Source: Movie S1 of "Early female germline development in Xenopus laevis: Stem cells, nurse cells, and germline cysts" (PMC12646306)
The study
The authors use single-cell RNA sequencing, fixed-tissue imaging and live imaging of the frog ovary to study early female germ cells. These include germline cysts, which are groups of sister germ cells (cystocytes) formed by divisions with incomplete cytokinesis and joined by intercellular bridges.

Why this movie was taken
It is part of the description of germline cysts before meiotic prophase, at the oogonial stage. A dissected juvenile ovary, with no drug treatment mentioned, was stained with the DNA dye Hoechst (grey) and imaged live for about 2 h. Only nuclei are labelled; cell outlines and bridges are not. According to the legend, germline nuclei stain less intensely than somatic nuclei. There is one panel, a 3D rendering inside a wire-frame box with tick marks. No clock or labelled scale bar is visible in the frames supplied, and the frame interval is not stated.

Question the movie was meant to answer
How do the germ cell nuclei of a cyst behave over time in the living ovary, in position, shape and arrangement relative to one another?

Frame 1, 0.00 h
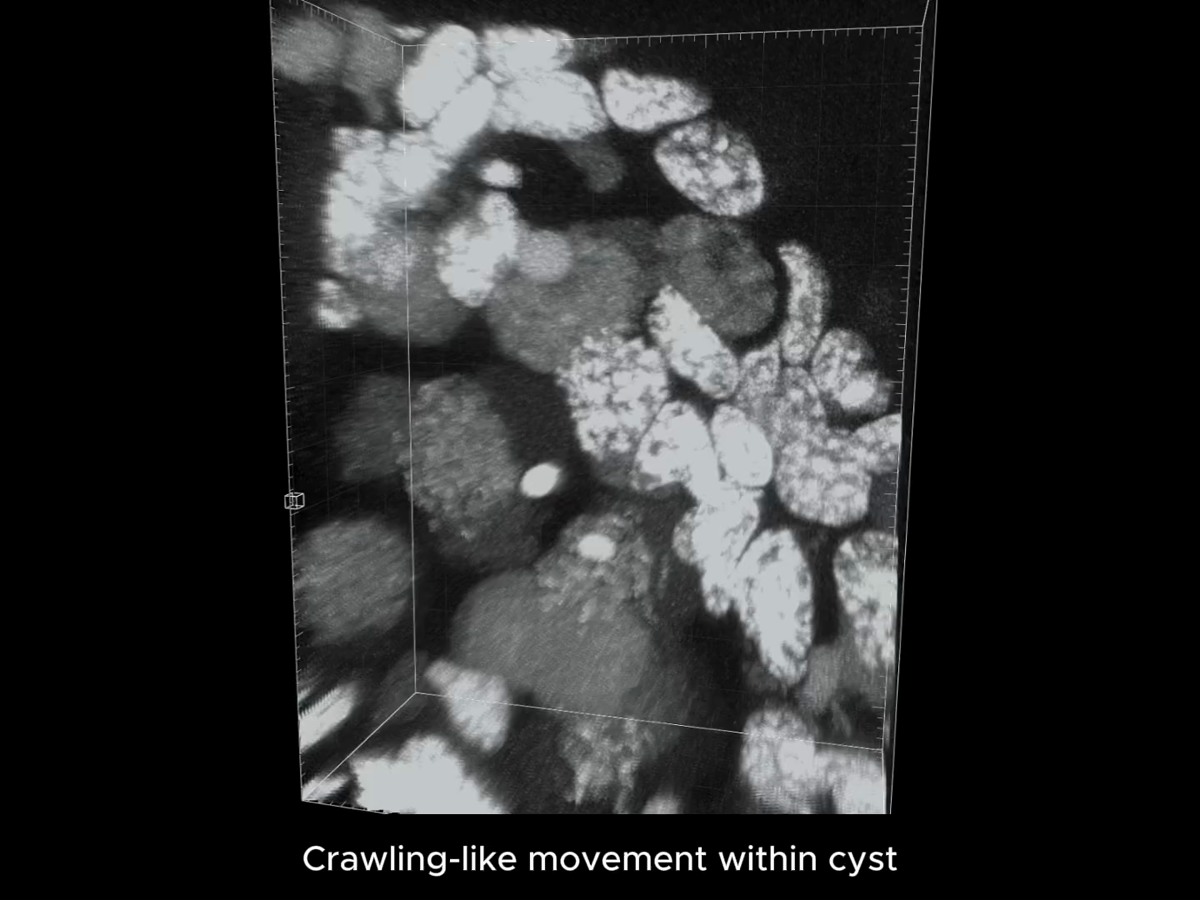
Cystocytes in this juvenile ovary are oogonia, still before meiotic prophase, growing as clusters wrapped by somatic cells. Sisters arise by divisions that stop short of full cytokinesis, so intercellular bridges keep their cytoplasm connected. In other animals, such bridges let sisters share material and coordinate their cycles. The bridges tether the cells but need not hold their nuclei still: cytoskeletal motors could shift a nucleus inside its cell, or a whole cell could shift against its sisters. The film asks which positions and shapes the nuclei adopt over two hours; its caption already calls the behaviour "crawling-like", which a single frame cannot test.

At the start, the germ cells' large, pale nuclei carry diffuse chromatin, their DNA spread through a big volume. They are crowded together, some overlapping in depth, and one beside the somatic border is lobed with darker pockets, probably nucleoli or infoldings. Large, distorted nuclei are known from primary oogonia of Xenopus tadpoles, whereas cysts contain secondary oogonia (PMC4821358), so this cell need not belong to a cyst. The surrounding somatic cells, probably pregranulosa and stromal, have smaller, often elongated nuclei with bright, clumped chromatin, lying along the germ cells' edges. A few small, intensely stained bodies may be condensed, dying nuclei. Hoechst leaves cytoplasm, membranes and bridges dark, so which nuclei share a cyst can only be inferred from proximity.

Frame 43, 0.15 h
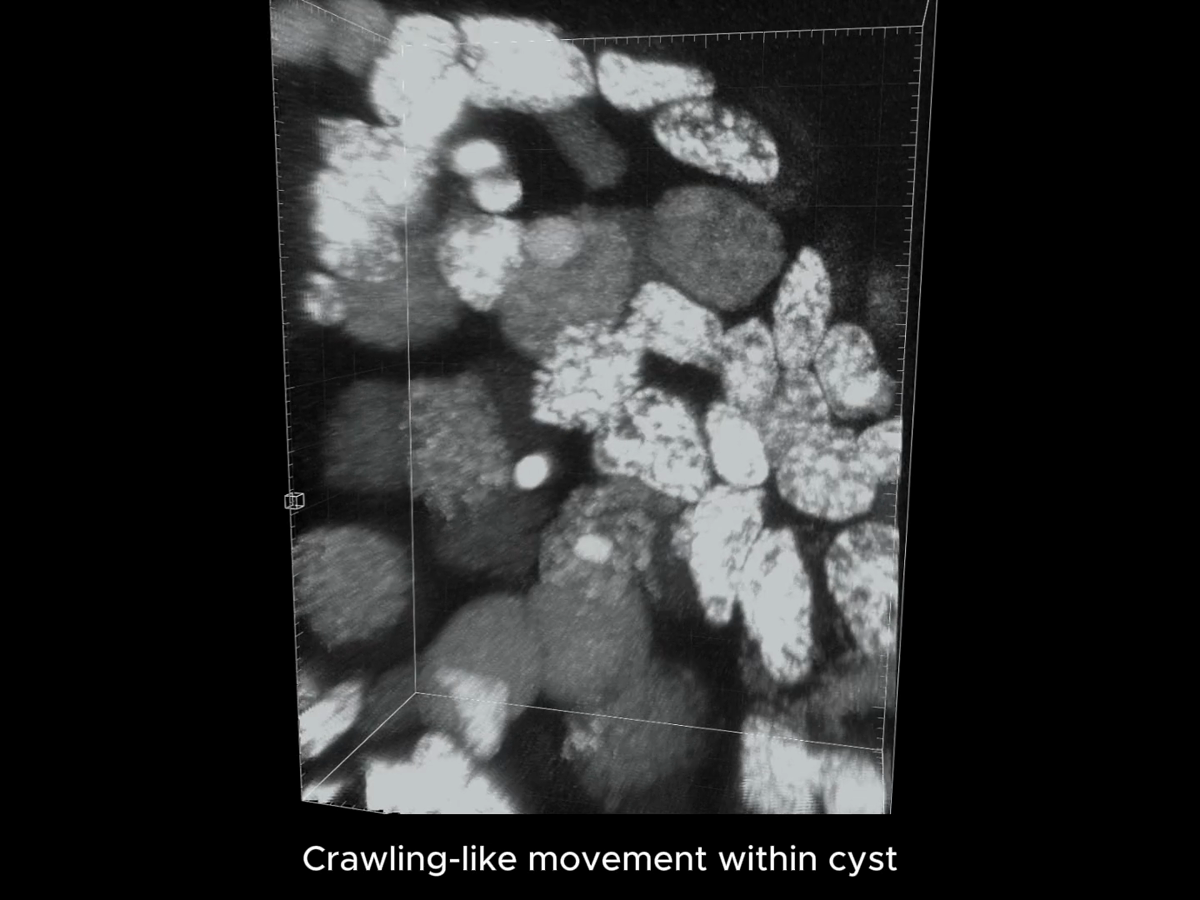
Germ cell nuclei are changing shape and position within minutes. The lobed oogonial nucleus at the somatic border smooths into a rounder form, then broadens. It moves together with the somatic nucleus it touches at the start, and a thin gap opens between them as that somatic nucleus flattens late in the interval. Its dark pockets fade, favouring transient infoldings over stable nucleoli, although rotation could hide them. Somatic nuclei below it rearrange, opening a nucleus-free gap. Several round germ nuclei farther from the border hardly shift, so whole-tissue drift cannot explain this.

Deeper in the cluster, what looked like one broad pale nucleus now has two domes with a seam between them. Overlapping nuclei sliding apart are likelier than division, since no condensed chromosomes appear; a deepening fold is also possible.

Actomyosin or microtubule motors in the germ cells could deform these nuclei, but squeezing by moving somatic cells would look similar. Without membranes, nuclear movement inside a cell cannot be distinguished from cell crawling.

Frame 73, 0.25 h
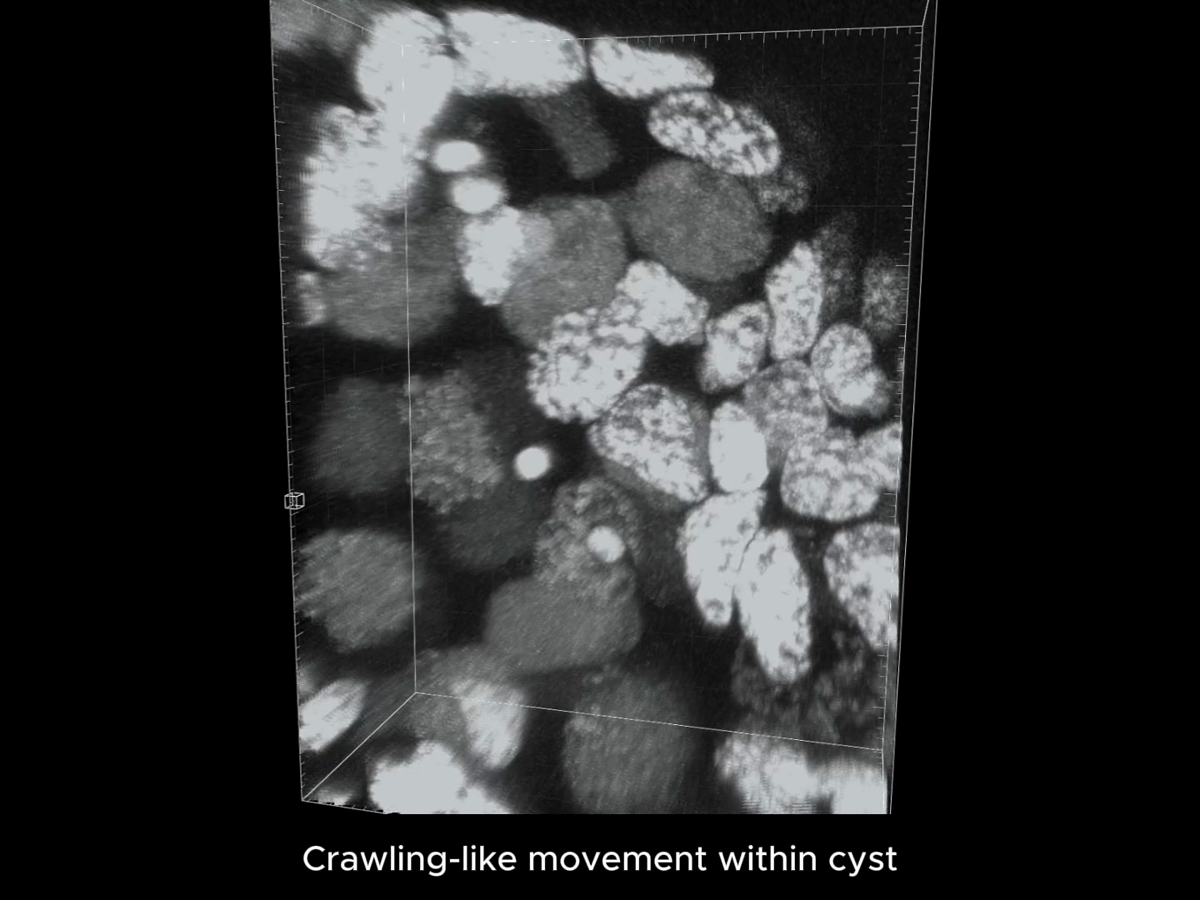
Two germ cell nuclei deep in the cluster are changing position relative to each other, which supports the earlier reading of overlapping nuclei over a deepening fold. The taller one swings across and flattens within a few minutes, ending broad with a tapered upper side, while its partner sinks away and dims beneath it. The germ nucleus below rounds up as a dark gap opens above it. No condensed chromosomes appear, so division remains unlikely.

At the somatic border, the once-lobed nucleus closes the thin gap to the somatic nucleus above and briefly draws out a blunt extension toward its germline neighbour. A slender, pale nucleus nearby, of uncertain identity, bends, kinks and straightens again, so its deformation is reversible. Such pliability suggests a soft nuclear envelope pushed or pulled by cytoskeletal forces, probably as the cell moves or its neighbours press on it.

Somatic nuclei also separate and reshape, so external squeezing remains possible. Several pale nuclei barely move, however, so the motion is local.

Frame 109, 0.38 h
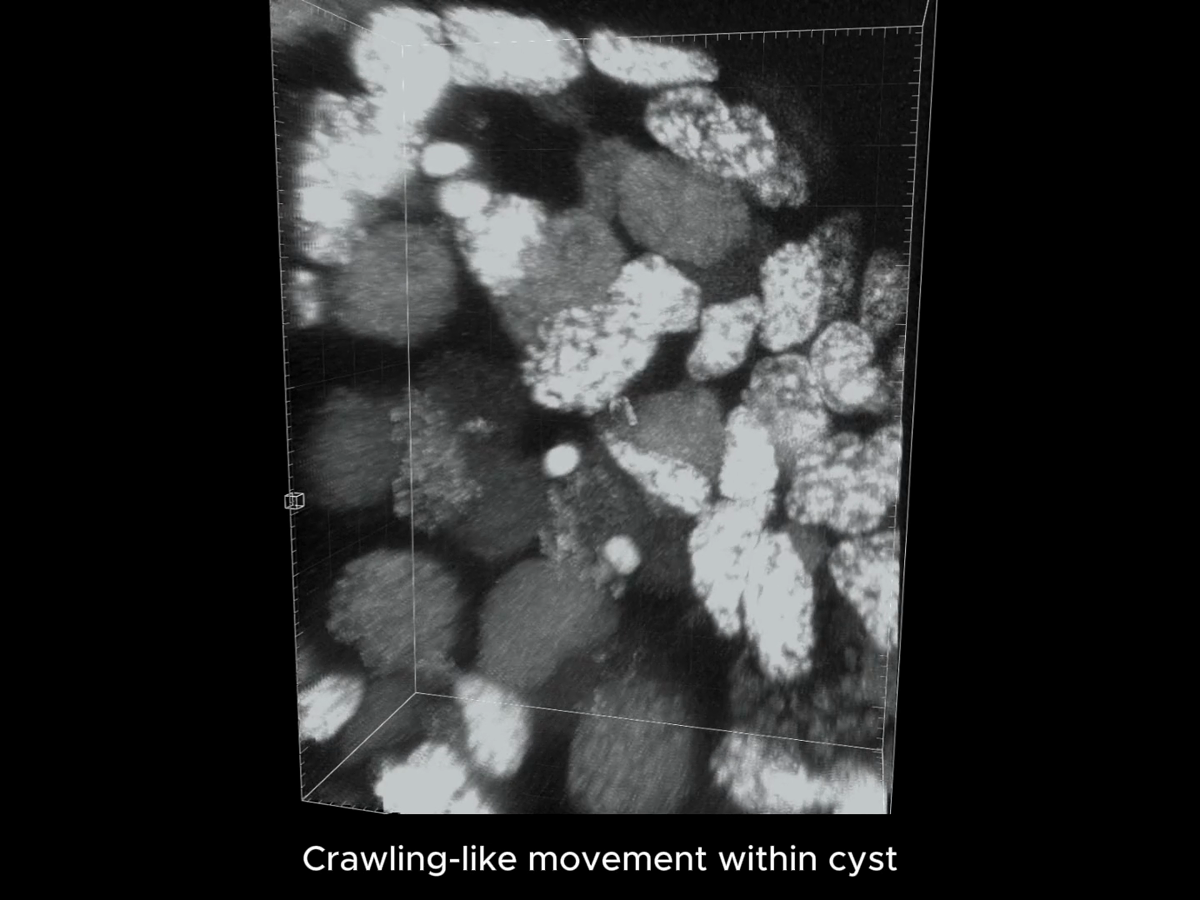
The slender pale nucleus near the somatic border moves deeper into the cluster, the clearest crawling-like behaviour so far. It first narrows into a leading bulb with a thin trailing tail, then gathers into a rounder mass against the flank of the once-lobed germ nucleus, which elongates and tilts. That sequence fits a soft nucleus squeezed through a tight passage; actomyosin contraction behind it or motors pulling ahead are both plausible. Its dim, even chromatin makes germline identity likelier.

Deeper down, the broad germ nucleus changes from flattened to upright and then rounder within minutes, while its neighbour shifts toward it, so shape changes still reverse.

A clumped somatic nucleus shrinks to a strip, exposing the pale nucleus beneath it. It may be sliding away, but granular caps over other nuclei also erode, so drift out of the imaged volume could explain this; mitosis is not established.

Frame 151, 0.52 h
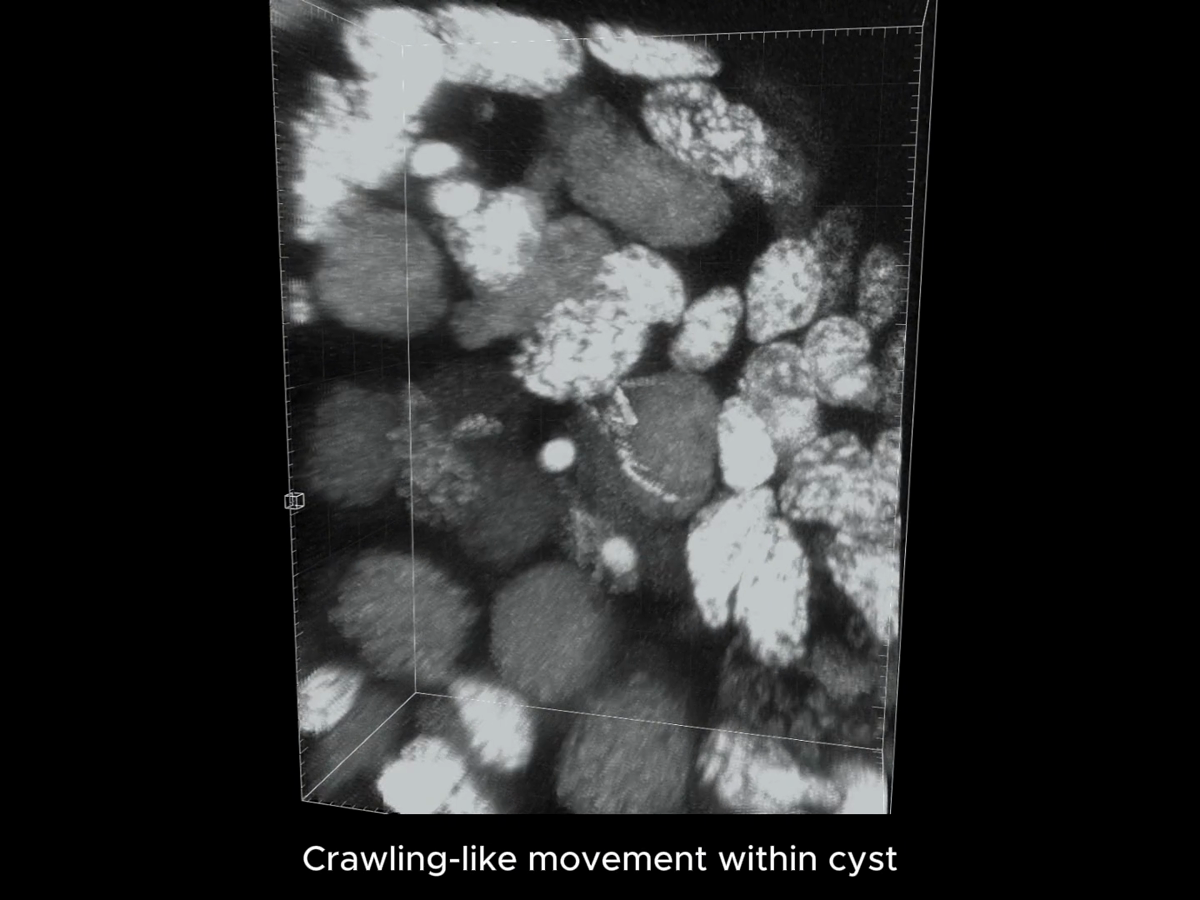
The slender nucleus is lining up end to end with the once-lobed germ nucleus along the somatic border, so by 0.52 h the pair looks like one long, slightly waisted rod. By about 0.45 h it has spread into a forked mass at the far end of the once-lobed nucleus. That end is about a fifth dimmer than the rest, while the brighter body keeps nearly the same length from 0.46 to 0.52 h, so most of the apparent stretching is probably overlap between two nuclei. The fork suggests a soft nucleus moulded by its neighbours or drawn into free space by the cytoskeleton.

The germ nucleus beside the pair pushes a tapered projection between a clumped somatic nucleus and a round germ nucleus, mostly in the last few minutes. Deeper in the cluster, the tilted oval nucleus rounds up again, whereas other germ nuclei stay round, so deformation remains local and reversible.

The clumped somatic strip thins to an arc, exposing more of the pale nucleus beneath. Since a granular cap deeper down also erodes, loss from the imaged volume remains likelier than mitosis or death.

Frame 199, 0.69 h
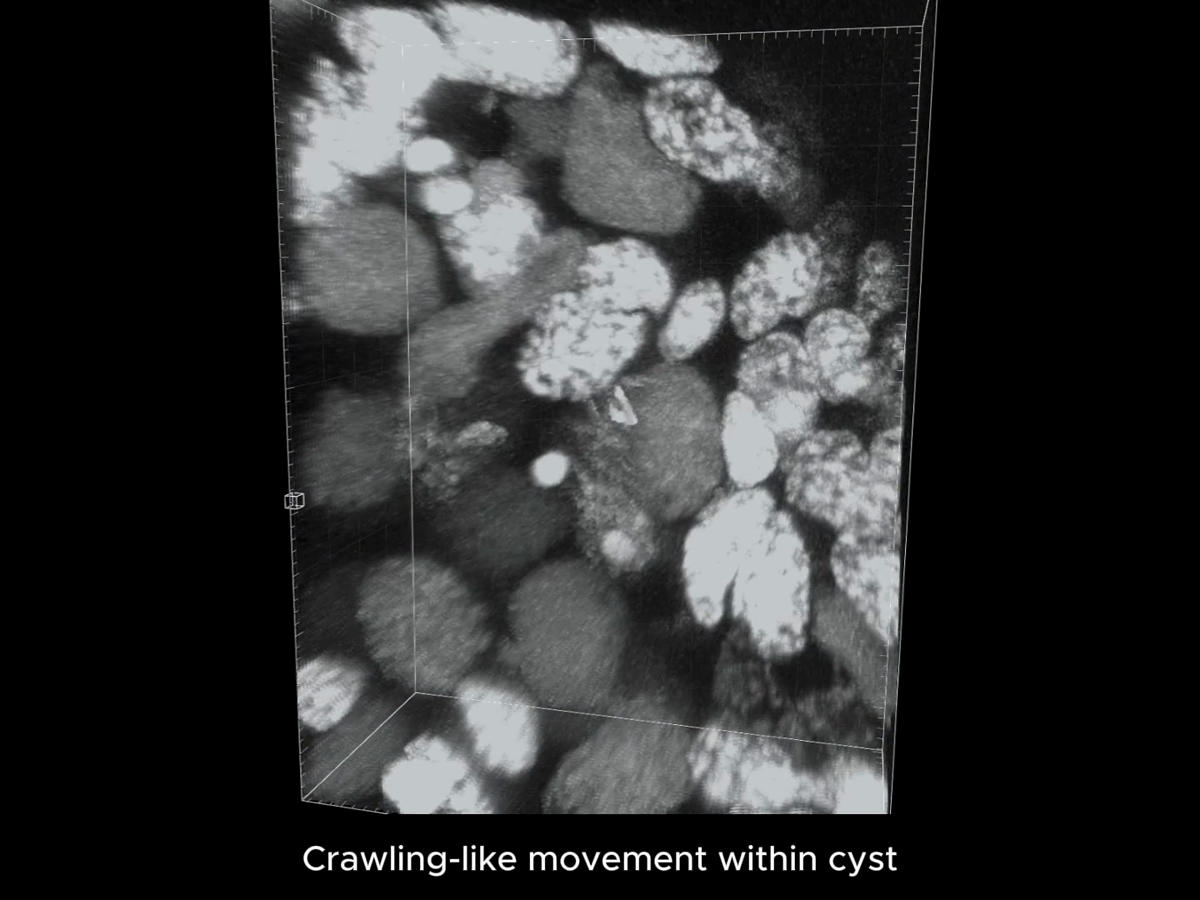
The germ cell nucleus that had sent out a tapered projection is now moving through the gap between two clumped somatic nuclei, away from the once-lobed nucleus. Its front advances steadily and broadens beyond the gap, while its rear narrows to a tail, most sharply after 0.66 h. The flanking somatic nuclei barely shift, which makes squeezing by them less likely and favours force from the germ cell, probably actomyosin contraction behind the nucleus or pulling ahead. Whole-cell crawling and nuclear movement within a cell remain indistinguishable.

The once-lobed nucleus now stands out as a broad wedge of its own, and its evenly bright part lengthens by about a third, as the dimmer nucleus separates beside it. A small round body also emerges beside it, then slips back behind a somatic nucleus. It is brighter than the germ nuclei and far brighter than the slender nucleus, so it is probably a separate compact nucleus or nuclear fragment.

Deeper down, one round germ nucleus elongates. The granular arc nearly vanishes without visible chromosome segregation, weakening mitosis further.

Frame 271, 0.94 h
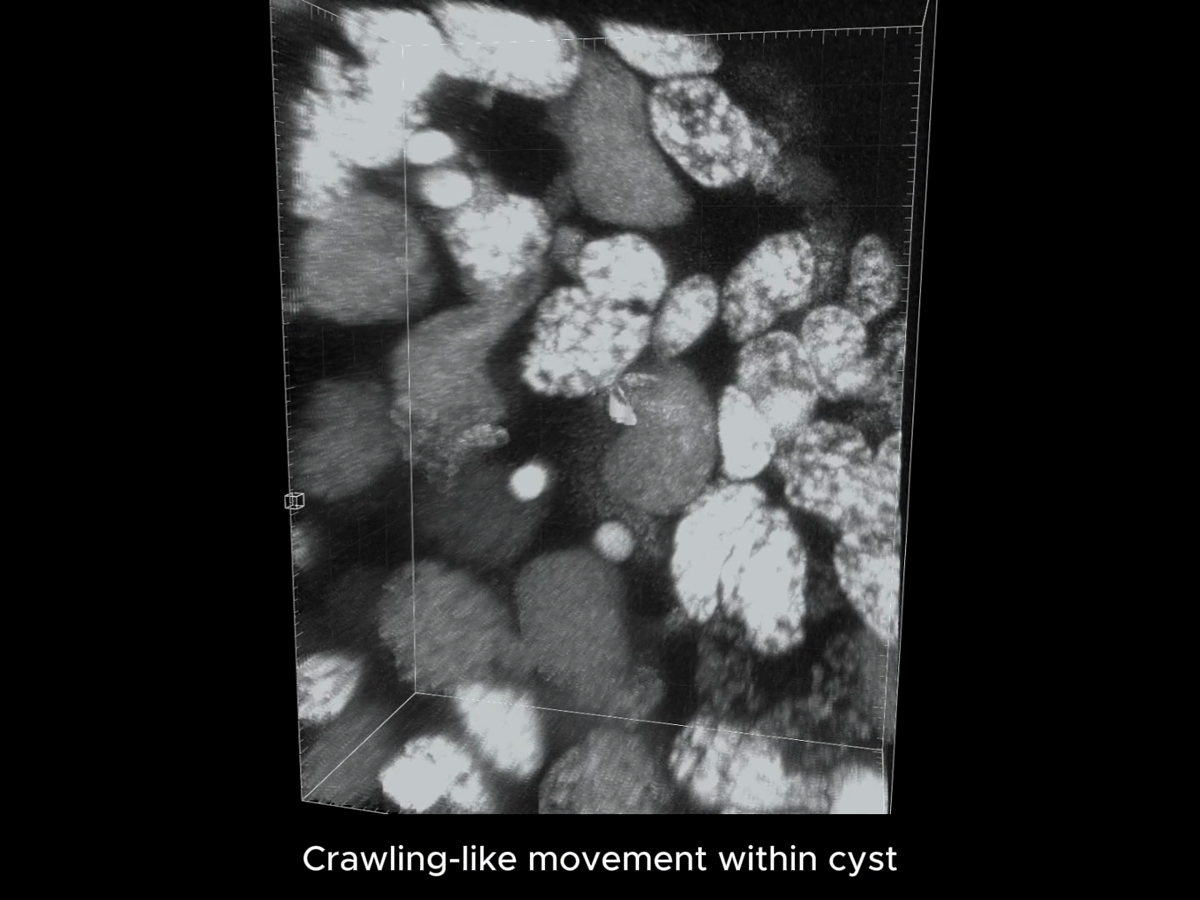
The germ cell nucleus crossing the somatic gap is finishing its passage. Its bulk gathers into a broad mass on the deeper side, the narrow part left between the clumped somatic nuclei shortens, and most of the rounding comes after 0.77 h. A soft nucleus regaining volume once past a constriction would look like this, with the tail drawn in by actomyosin contraction or by its own elastic recoil. A small pale body stays in the gap near the tail; it could be a neighbouring nucleus uncovered by the retreat, and fragmentation is not established.

The once-lobed nucleus lengthens slightly more and becomes waisted as its dim neighbour slides against or behind it, so overlap may add to its breadth. Deeper down, one round germ nucleus moves up to its neighbour, closing the space between them, so these nuclei can converge as well as separate. Near the far somatic group, a pale nucleus vanishes from view mostly between 0.85 and 0.90 h, probably moving behind other nuclei or out of the volume. The condensed bodies persist, and no chromosome segregation appears.

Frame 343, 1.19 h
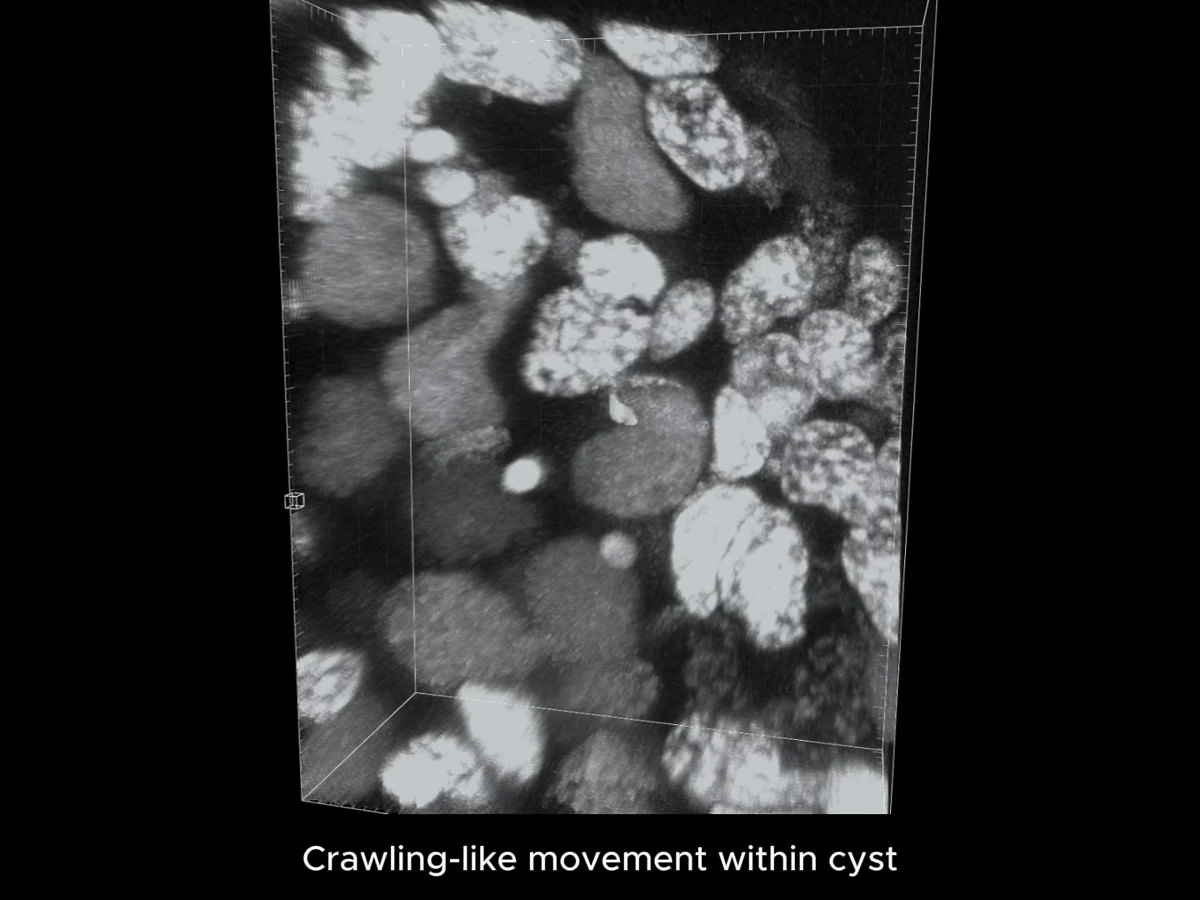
A smooth, pale, probably germline nucleus beside the inner somatic cluster is advancing as a broad lobe into the nucleus-free space toward the germ cells. The lobe gains about a quarter of a nuclear width on the nearest somatic nuclei, and the outline turns from rounded to bean-shaped around a small, bright wedge of DNA. The side facing the cluster withdraws much less, so this is not simple drift. The part that stays behind carries coarser, brighter speckle than the smooth lobe, as a thin layer of overlying somatic chromatin would. The bean could therefore be one nucleus bending past the wedge, or a smooth nucleus sliding out from beneath part of another. The clumped somatic nuclei hardly move, so force from the germ cell is likelier than squeezing by them.

The crossing nucleus slows: its body rounds further, but a faint tail stays between the somatic nuclei, so passage is incomplete. The once-lobed nucleus loses its dim flank and looks slimmer, as expected if overlap had added breadth. Deeper down, a germ nucleus edges up to a small condensed body. No chromosomes segregate.

